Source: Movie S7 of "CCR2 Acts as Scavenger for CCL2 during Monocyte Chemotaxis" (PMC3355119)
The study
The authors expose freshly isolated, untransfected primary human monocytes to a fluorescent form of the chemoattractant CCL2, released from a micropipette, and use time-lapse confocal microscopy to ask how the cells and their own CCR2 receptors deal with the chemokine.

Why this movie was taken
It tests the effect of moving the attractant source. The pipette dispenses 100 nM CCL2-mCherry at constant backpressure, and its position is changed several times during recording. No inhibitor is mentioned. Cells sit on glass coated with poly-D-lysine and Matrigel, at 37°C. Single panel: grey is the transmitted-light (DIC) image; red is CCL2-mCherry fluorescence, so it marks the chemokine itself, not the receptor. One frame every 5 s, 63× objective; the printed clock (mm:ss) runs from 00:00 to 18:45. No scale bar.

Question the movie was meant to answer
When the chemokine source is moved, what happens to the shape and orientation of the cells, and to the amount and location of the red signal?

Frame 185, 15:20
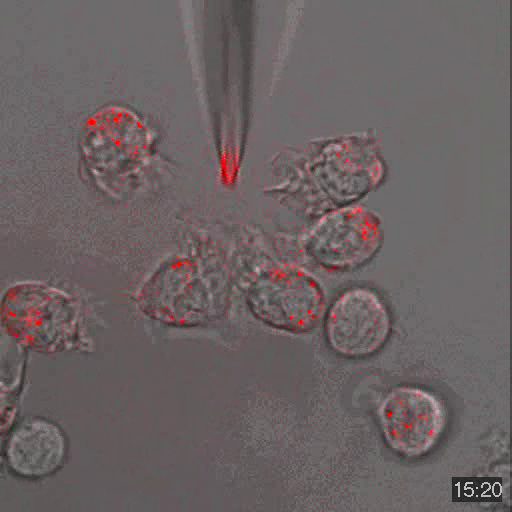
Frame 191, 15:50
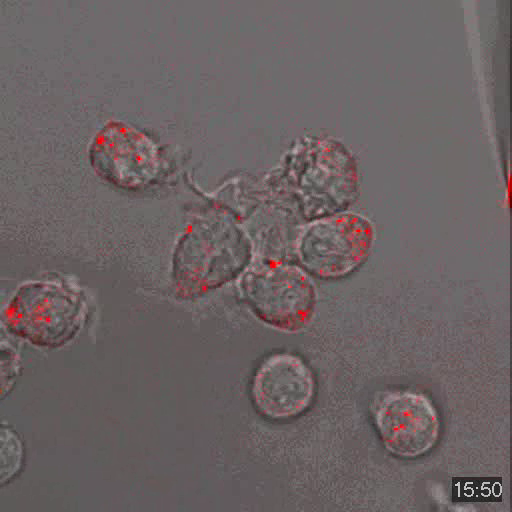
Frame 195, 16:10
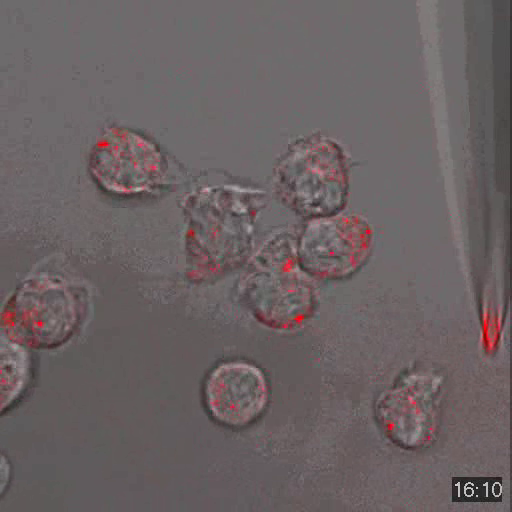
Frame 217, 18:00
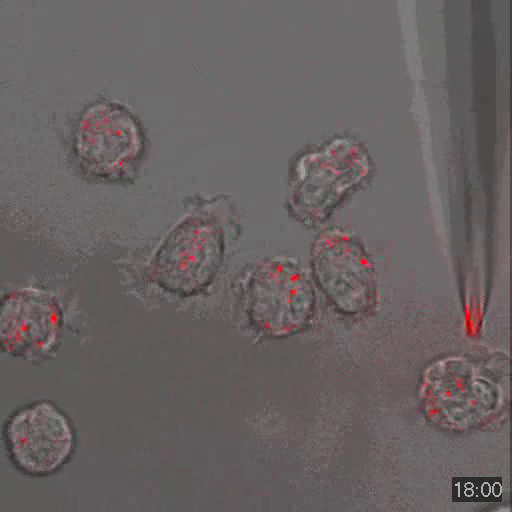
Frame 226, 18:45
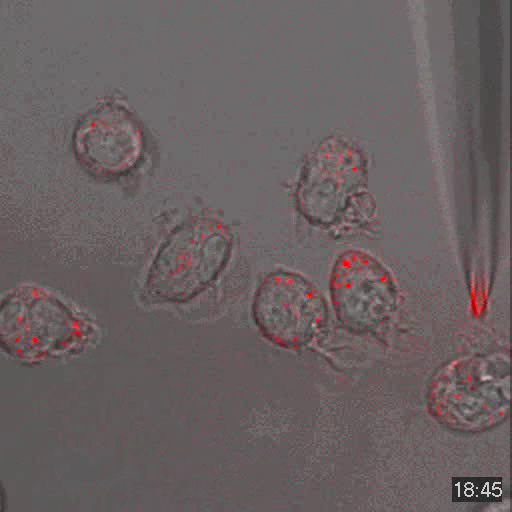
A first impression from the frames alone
A monocyte that reaches the source appears to switch off the cue for its neighbours, and the cue returns at once when the tip is retracted. Seen: as this cell covers the tip, the free CCL2-mCherry haze falls to about 40% of its 16:20 level by 17:45 while the tip stays bright. The central, left and upper-left cells round up or lose alignment. When the tip retracts at 18:00 the haze returns within 5 s, and from 18:10 to 18:30 the trio ruffles toward the plume. Inference: the first arrival can blind followers, mainly by blocking or deflecting outflow, because uptake would not end so abruptly. It is an unplanned off/on test of whether alignment needs continuous cue.

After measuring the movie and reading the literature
First cell to arrive appears to plug pipette
In three of three clear filmed cases the free attractant fell when a monocyte sat on the pipette tip, and in the one case with a second, non-absorbed chemokine both fell together, which suggests obstruction rather than uptake; whether this blinds the neighbouring cells is not established.

Chemotaxing monocytes need a continuing cue, and the source paper closes by suggesting that early cells weaken it for later ones by consuming it. The end of Movie S7 suggests a simpler cause of a weaker cue, but with limits to state first: there is no pressure record, release coincided with tip movement, and Movie S9 shows large haze swings with no cell on the tip.

What is seen: a monocyte's protrusion reaches the orifice at frames 199-201 and spreads past it. The free CCL2-mCherry haze then falls to about 30-36% of its corrected level in three boxes (6-55% across all six), while the tip stays bright. At frame 217 the tip jumps free and four of six boxes pass half-recovery in that 5 s frame. Lamp or gain changes cannot do this. Part of the field was already declining slowly before contact.

Across movies, haze fell with a cell on the tip in 3 of 3 clear events (S7, S4, S1) and returned in 2 of 2 clear releases (S7, S4). S5 is weak, S3 untestable, S9 contrary. S1 had slipped a little beforehand and rebounded briefly during coverage.

Uptake or obstruction? One event speaks to this. In S4 the pipette also releases CCL20-EYFP, which the authors report is not internalised. With a cell on the tip, red fell 20.7 to 5.9 and green 16.9 to 4.5, with the ratio 1.23 to 1.31, and both returned. Uptake should dim red selectively. Spectral bleed and a later unexplained ratio drift are caveats. Obstruction is thus favoured, not proven.

Do neighbours lose the cue? This is the weak part. Most S7 neighbours were losing old fronts at frames 193-200, after the pipette moved and before the haze fell. Only 1 of 5, the right-hand cell, visibly lost a new lamella as the haze fell, and front texture fell in only 1 of 3 measured cells; in the middle cell it was higher. The 2 close followers in S1 kept their fronts in the short remaining film. After release, 3 of 5 S7 neighbours ruffled toward the tip within about 10-30 s. S4 stills show neighbours rounding and repolarising, uncounted.

The need for a continuing cue is already published here. Obstruction is not mentioned in the text read, and Fig. 6 skips the interval; Fig. 3 was not viewed. The value is mainly an assay caveat: a weaker cue behind the first arrival should not be credited to scavenging without a co-released tracer.

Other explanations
1. Consumption by the covering cell as the main cause (about 6%). For: the paper demonstrates uptake. Against: CCL20-EYFP falls in step in the single S4 event, and S7 near-tip recovery is within one 5 s frame. Not excluded if the S4 red haze is mostly bleed.
2. Independent pressure or flow fluctuation (about 10%). For: S9 background swings, e.g. about 38 to 22.5 between frames 80 and 90-100, no cell on the tip; slow pre-contact decline in S7. Against: the steep fall coincides with contact in S7 and the fall occurs with a cell on the tip in 3 of 3 clear events.
3. Tip pressed on glass or clogged, freed by movement (about 5%). For: the tip drifted about 20 px down and recovery came with tip movement. Against: onset tracks the spreading protrusion. It may act together with the cell.
4. Lamp, gain, bleaching, display scaling (under 1%): tip brightness steady.
5. For S7 neighbour rounding: the earlier move of the source, not the block (about 80% for the rounding at 193-200), since it precedes the haze fall.

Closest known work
PMC3355119 (source; the only paper opened). Same: monocytes need a continuing cue, lose shape without it, and early cells may weaken the cue for later ones. Differs: by consumption, not obstruction; haze not measured. Left as new: the coincidence of a cell on the tip with loss of free attractant (3 of 3 clear events) and the parallel loss of a non-internalised chemokine (1 event).
Not opened, title or abstract opening only: PMC2855346 (micropipette polarisation of monocytic cells; may mention blocking, unchecked); PMC4794234 (self-generated gradients, leaders degrade attractant and followers are undirected); PMC5507070 (temporal gradients limit neutrophil accumulation); PMC4272253 (directional sensing suppressed while attractant falls). Two searches on a cell blocking a pipette or source gave no direct match, weak evidence of absence.

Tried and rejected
Automatic segmentation of neighbours failed because grey banding and touching cells merged; not used. Hand-centred sector texture: supports a restart in 3 of 3 cells but a loss during the block in only 1 of 3. Automatic tip tracking is unreliable in S7 early frames and in S4, so fixed boxes and stills were used. Whole-field haze was insensitive in S3. Lamp or gain change rejected. No duplicated frames. Rejected: that the block made the central, left and upper-left S7 cells round up.

